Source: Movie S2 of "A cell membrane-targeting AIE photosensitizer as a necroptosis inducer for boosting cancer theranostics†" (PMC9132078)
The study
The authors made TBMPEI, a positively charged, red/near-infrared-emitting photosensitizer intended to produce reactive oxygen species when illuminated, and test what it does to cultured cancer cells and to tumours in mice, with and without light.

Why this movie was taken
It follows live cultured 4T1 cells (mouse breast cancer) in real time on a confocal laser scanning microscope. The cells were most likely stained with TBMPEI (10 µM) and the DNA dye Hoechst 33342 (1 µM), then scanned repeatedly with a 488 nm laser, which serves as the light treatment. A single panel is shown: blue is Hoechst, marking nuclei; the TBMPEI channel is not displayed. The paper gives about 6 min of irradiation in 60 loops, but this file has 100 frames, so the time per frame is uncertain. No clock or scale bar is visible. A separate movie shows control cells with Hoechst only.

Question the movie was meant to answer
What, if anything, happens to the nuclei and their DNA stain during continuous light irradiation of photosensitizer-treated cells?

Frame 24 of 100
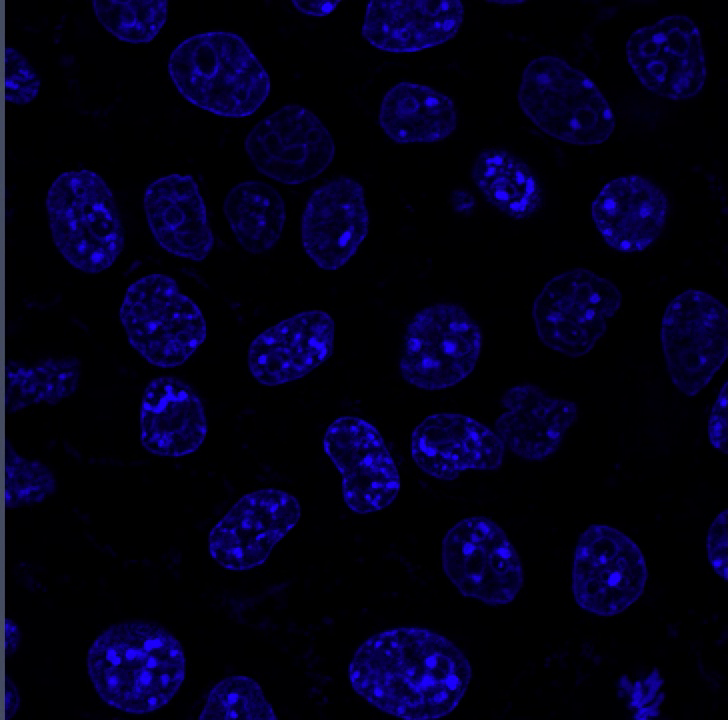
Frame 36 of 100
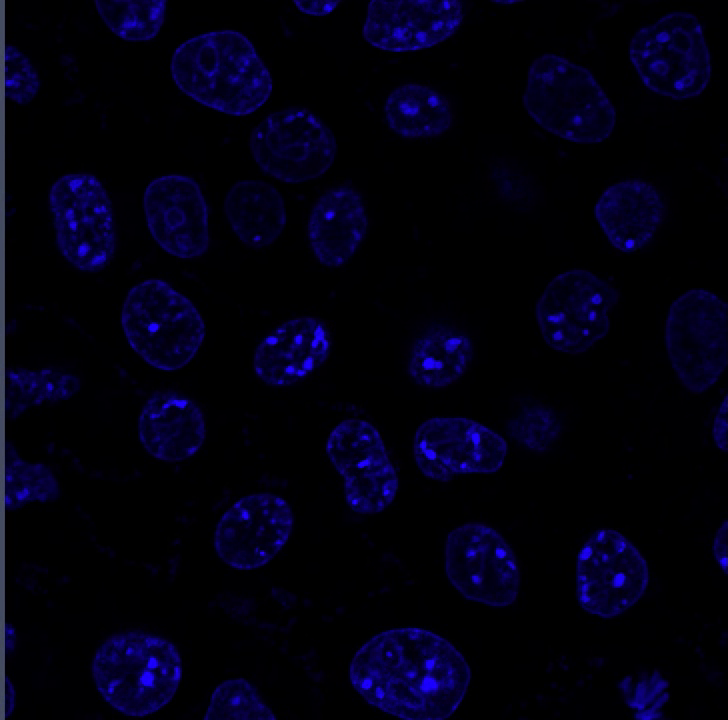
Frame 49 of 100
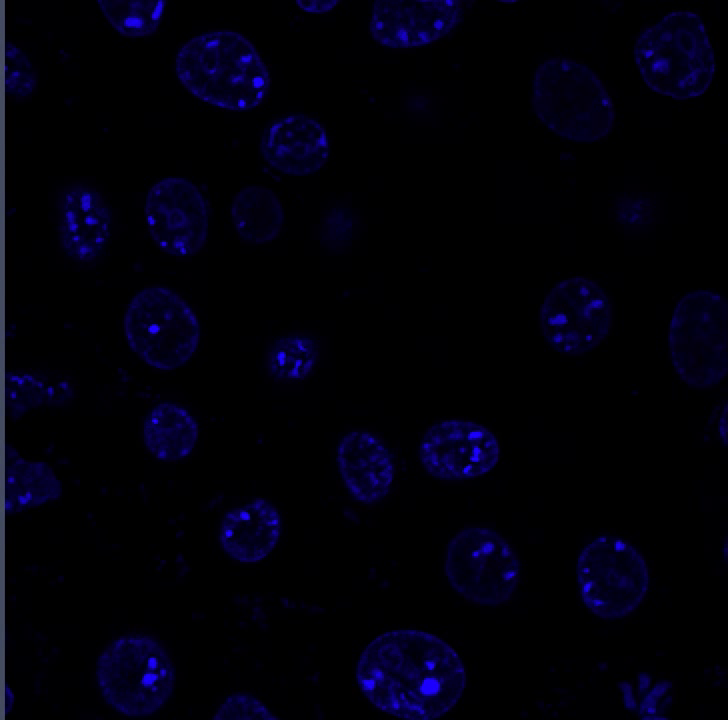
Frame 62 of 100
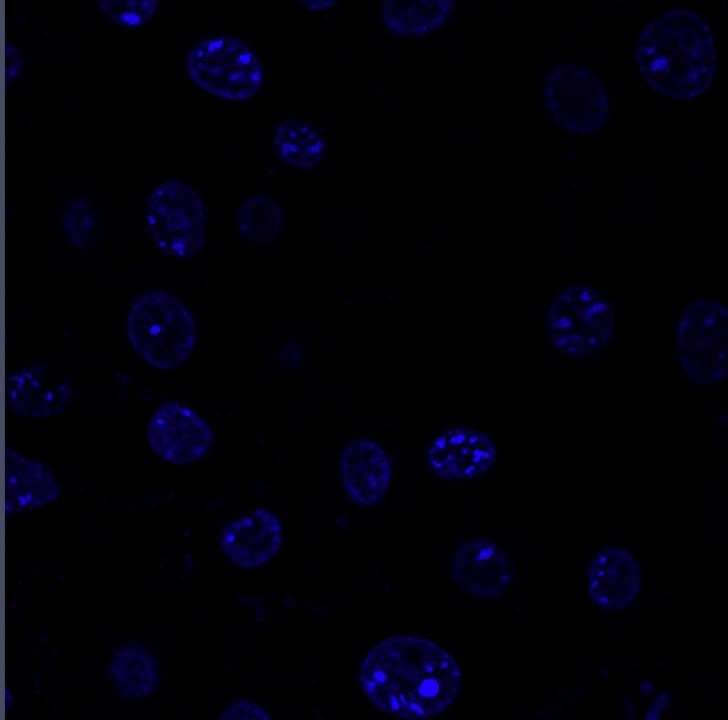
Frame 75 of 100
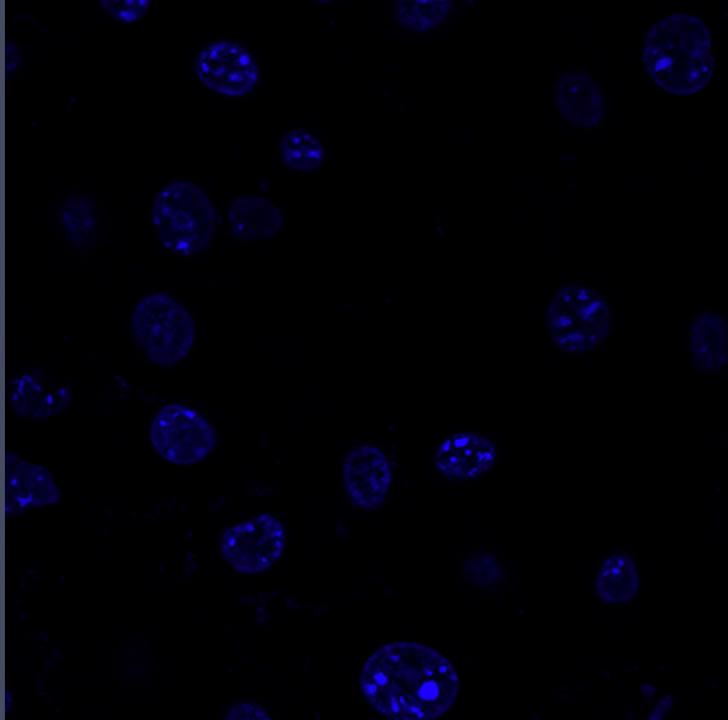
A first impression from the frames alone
One nucleus brings a chain of chromocentres back into view, widens and slides sideways, while many nuclei elsewhere are leaving the section. Seen: around frames 23-34 this nucleus carries a curved chain of bright chromocentres along its upper side. By about frames 43-49 the chain is reduced to a few small rim spots in a smaller round profile. From about frame 54 the profile widens and moves toward the field centre, and by frames 75-100 a curved bright chain lies along the same side again. The near edge of the nucleus above it scarcely moves between frames 49 and 100. Inference: if this is the same heterochromatin, the section has reversed or the nucleus has tilted, which one-way stage drift cannot produce. The nucleus would then be a built-in control, with similar chromatin seen early and late at about the same depth. The return of the chain argues against its irreversible dispersal. Alternatives are a second, different chain at another depth, or chromocentres re-clustering.

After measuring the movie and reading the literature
Nucleus rebounds as a neighbouring bulge disappears
In light-treated cancer cells, one nucleus that seemed to shrink and lose a chain of bright DNA clumps jumped sideways as a bulge beside it vanished, and later showed the same clumps again, so part of its apparent DNA loss was a change in which slice of it was being imaged.

No z-stack, bead or repeat field exists, so the cause and the tilt below are inferences from one nucleus.

The observation holds. The nucleus shrinks from about 4670 px (frame 20) to 2557 px (frame 50) and regrows to 3245 px; its bright chain falls from 508 to 86 px and returns to 204 px. The chain is the same one. Its upper half at frames 56, 70-80 and 90-100 best resembles frames 44, 40 and 38, running backwards through its own earlier images; the lower half had already returned to frame 39 by frame 56. At frame 100 the matches are 0.88 and 0.86, against highest values of 0.72 and 0.82 from other nuclei (n=102), so the lower-half margin is small. The late view equals frames 37-40, not 23-34. Halves returning at different times suggest tilt.

The companion channels add a possible reason for the sideways move. A dark round bulge grows beyond the cell border from about frame 35, bowing the border and nuclear edge leftward. It vanishes at frames 51-52; the border springs from x=201 to 208, then 212, and the nucleus steps right and widens. In that step only 2 of 25 nuclei move more than 1 px. Background drift explains about 5 of 19 px overall, while other nuclei often moved 7-14 px.

Several results narrow this. By frame label the nucleus moves one frame before the bulge vanishes in red and transmitted light; scan order may explain it but is unresolved. Shrinkage before frame 35 precedes the bulge, and most chain return comes after frame 66. Nuclear jumps are common: 33 steps in 16 nuclei, none in the control (0 of 826). Of the 33, 14 coincide with an unusual local membrane-channel change (base rate 2.3%) and 22 with a transmitted-light change (base 6.1%), not independently. Of ten steps inspected by eye, only the target has a visible neighbouring bulge lost; one other has its own cell outline caving in; eight show neither. Also, 7 of 18 nuclei show some early similarity dip, three larger than the target's.

So: the same heterochromatin was seen again, and the step was local; a link to the bulge is likely for this nucleus only. Summed section signal fell to 132k and recovered to 207k, so part of its apparent loss was geometry. This says nothing about degradation in the other nuclei. The paper reports swelling, shrinkage and DNA degradation from stills and not this. The nearest paper opened, PMC5752838, describes abrupt membrane rupture in necroptosis; the displaced neighbouring nucleus is what is left as new.

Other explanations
1. Stage or focus reversal, 5%. Against: indices 14, 24, 30 match steadily closer with no early peak; the nucleus above keeps shrinking; 2 of 25 step at 50. For: slow shared xy drift and 7 of 18 nuclei with some early dip, at differing times.
2. Different chain at another depth, 5%. Against: both halves exceed the half-mask null maximum; the lower half only narrowly.
3. Dispersal and re-clustering, 3-5%. Against: same positions, reverse order. Not excluded without z-stacks.
4. The bulge slid out of section, or the bulge and nucleus were both moved by a third event such as rupture of the nucleus's own cell, 25%. For: 8 of 10 inspected steps lack a visible neighbour bulge, so nuclei can jump without one; blue label leads by one frame. Against: border curvature and nuclear edge change together.
5. Compression or splice artefact, under 2%. Against: present in three separate files within one frame; no duplicates.

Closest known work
PMC5752838 (passages opened), nearest: necroptotic swelling with explosion-like membrane rupture and shed bubbles. Same: abrupt membrane events in dying cells. Different, in passages read: no adjacent nucleus displaced or re-sectioned.
PMC9132078 (source, passages opened): same movie; loss read as DNA degradation.
PMC11174527 (passages opened): 3D height and nuclear section area differ by death type; no rebound.
PMC10786458 (abstract only): reversible chromatin displacement under local heating; different cause.
PMC3206950 (abstract only): cytoplasmic blebs and nuclear budding; different.
Left as new: one timed example of a nucleus moving as a neighbouring bulge vanishes, with the same heterochromatin seen before and after.

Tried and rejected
Whole-nucleus matching mixed the two halves and gave frame 40 for most late frames; separated in a check, with its null in a check. A chain script failed on a missing track and was rerun. Chain-to-nucleoplasm ratio was rejected as a stain-loss measure: saturated, display scaling unknown. Generalising 'bulge loss moves nuclei' was rejected: 1 of 10 inspected events. My first reading that the target was nearly alone in stepping holds for frame 50 only; 16 nuclei step at some time. Six literature searches gave no match.

